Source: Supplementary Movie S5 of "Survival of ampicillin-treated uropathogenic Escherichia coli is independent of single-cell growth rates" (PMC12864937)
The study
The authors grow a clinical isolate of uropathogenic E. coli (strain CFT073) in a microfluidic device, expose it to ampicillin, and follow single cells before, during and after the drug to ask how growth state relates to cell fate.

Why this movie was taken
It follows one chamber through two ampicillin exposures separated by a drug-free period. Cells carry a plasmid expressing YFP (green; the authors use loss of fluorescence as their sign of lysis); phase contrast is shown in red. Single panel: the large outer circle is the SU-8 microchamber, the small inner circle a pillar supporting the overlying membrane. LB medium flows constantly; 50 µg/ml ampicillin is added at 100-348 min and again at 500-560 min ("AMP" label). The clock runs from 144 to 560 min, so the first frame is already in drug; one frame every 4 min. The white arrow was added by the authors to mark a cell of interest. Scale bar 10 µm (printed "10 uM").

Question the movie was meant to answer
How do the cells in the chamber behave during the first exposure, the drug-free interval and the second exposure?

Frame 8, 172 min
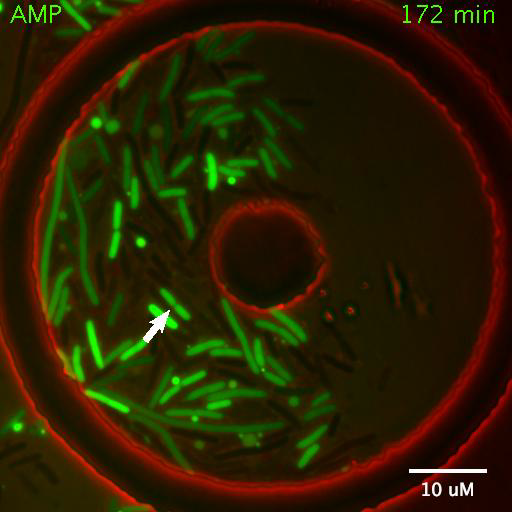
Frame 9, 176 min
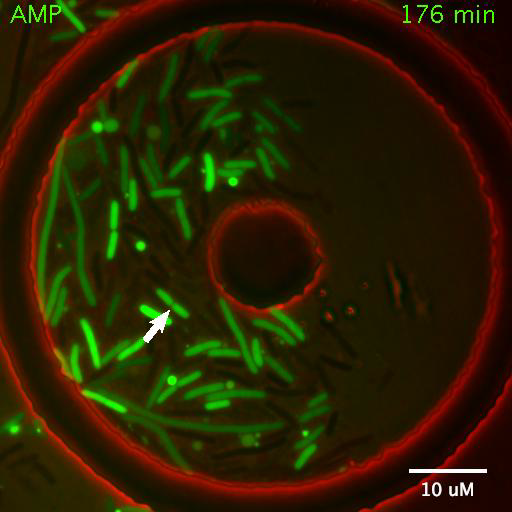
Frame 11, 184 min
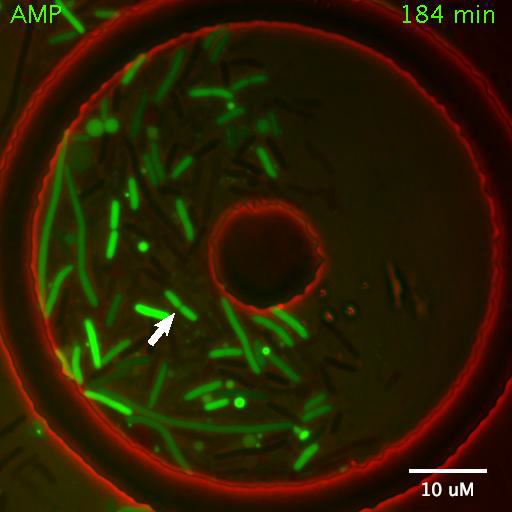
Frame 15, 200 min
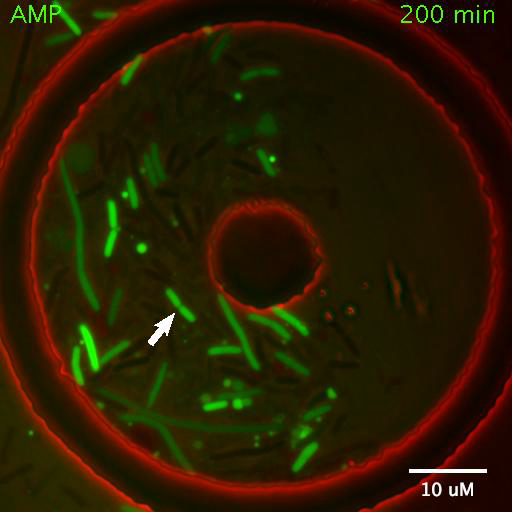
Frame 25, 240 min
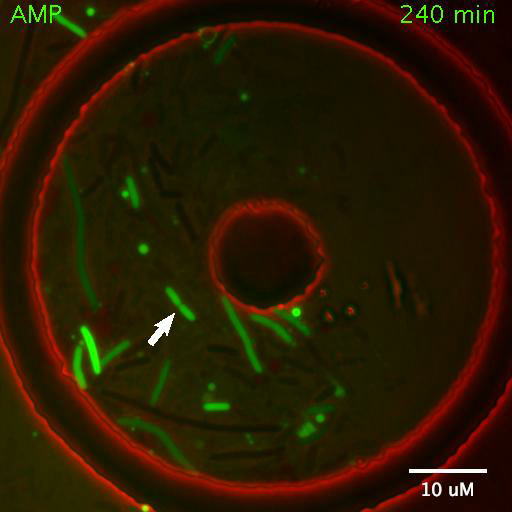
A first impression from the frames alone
A resealed lysis product retains YFP for over four hours while most similar spheres vanish in minutes. Seen: the sphere left by a bright rod that bulged at 168 min is visible at 172 min and a sphere at that place is still present through about 440 min, dimming slowly without obvious swelling, until the growing colony reaches it. A small dot remains in that area to 560 min, though its identity is uncertain. Established: unprotected spheroplasts usually burst in dilute medium. Inference: this body may have balanced osmotically, kept part of its wall, or become a low-turgor sealed vesicle. It could resemble an L-form-like body, but no growth is seen.

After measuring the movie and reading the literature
Some ampicillin lysis bubbles hold fluorescence for hours
When ampicillin bursts these bacteria, a few of the small round bodies left behind (about 9 seen in five movies) keep fluorescent protein for four hours or more while slowly fading, and none of them was seen to grow or revive.

Untested first: no membrane, wall or DNA label exists, so whether the body is sealed cannot be shown from these movies.

Ampicillin weakens the wall until the membrane bulges and bursts. The first reader picked a fluorescent sphere that seemed to outlast the rest by hours. The object is real. At 164 min a bright rod is smooth; at 168 min it carries a bulge; at 172 min the rod is dark and a bright sphere lies beside it. It is then one continuous spot until the regrowing colony touches it near 436 min. Its width stays near 8.5 px, roughly 1.1 um, while YFP falls smoothly with a half-life near 80 min, with no step at drug removal. The dot noted at 560 min is a different object.

It is not unique. In a drift-corrected census of five LB movies, 50 of 149 round bodies lasted an hour or more and 8 lasted four hours or more (a ninth long track was debris); one more was followed by hand. They come from three of the five movies; S1 and S4 have none. No such track began before drug in the four other movies.

The best reading for this sphere is a detached lysis bulge that is inert. The birth test supports that origin for about 6 of 13 bodies lasting three hours or more; the rest are mostly smaller dots without a visible parent rod, so the explanation should not be extended to all. Also against a simple story: two of the eight narrow by 17-19%, an attached sphere enlarges and dims at 356 min, and several bright spheres vanish abruptly. The fading is faster than in an intact rod or debris, so bleaching alone may not explain it. An aggregate or a remnant with some wall is not excluded. A living L-form is unlikely: no growth while the arrowed pair regrew. Roof support in a 0.8-1 um chamber is only a hypothesis.

The source paper describes L-form shapes in M9 but, in the text, figures and supplementary legends read, not these remnants; supplementary images and Figs 4-6 were not seen. The nearest precedent, PMC8372035, reports that flow-detached bulges 'remain stable without further growth'. PMC12074638 shows L-form-like cells that do grow. What remains new is duration, size and fading rate in a clinical strain: a new case of a known kind, useful mainly as a caution when fluorescence loss is used to count lysis.

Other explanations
1. Aggregate or inclusion without a membrane (~12% for this sphere; higher for the small dots without a visible parent rod). For: static, compact, constant width. Against, for this sphere: begins as a flank bulge and is as wide as a cell; S3 enlarges and some bright spheres vanish between frames, more like bursting or being carried off than an aggregate.
2. Spheroplast with residual wall (~10%): cannot be separated from the best explanation here.
3. Living L-form-like cell (~5%). Against: no growth, steady YFP loss, while the arrowed pair regrew.
4. Successive spheres, stage step, focus or display artefact (<2%): continuous track, smooth decay across the frame 53 step, repeats elsewhere.

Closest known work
Nearest: PMC8372035 (opened). E. coli on cephalexin: bulges last ~3 min without osmotic shock, tens of minutes with it; under flow at 0 mM sorbitol 'bulges can be detached from cells by the flow and remain stable without further growth'. Same: detached, stable, non-growing bulges in flowing unprotected medium. Left as new: survival for >=4 h, YFP retention, dimming rate, ampicillin and a uropathogenic strain. Their supplementary figure was not seen and may show duration.
PMC12074638 (opened): ampicillin, 0.8-um membrane-covered chambers, L-form-like cells that grow and divide. Differs: these bodies do not.
PMC12864937 (source).
PMC4401780 (abstract only): whole-cell spheres in Vibrio cholerae.

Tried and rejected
A check fit was at the wrong coordinates; discarded. A check gave no output. The first censuses did not correct the stage jump at frame 91 in Movies S2 and S3, which split single bodies in two and made apparent births (rows m2a, m2c); their counts are replaced by a check. A check itself still includes false bodies (phase debris in S4, wall-edge dots in S5) and breaks some tracks. Fits after frame 75 and tracks of rodB, rodD and S5 were captured by neighbours. Box decay outside the chamber mixes cells and text. Clipping hides early fading in bright spheres. S3's change at 356 min coincides with washout and a refocus or stage step, so no cause is assigned. A washout effect on this sphere was tested: none.

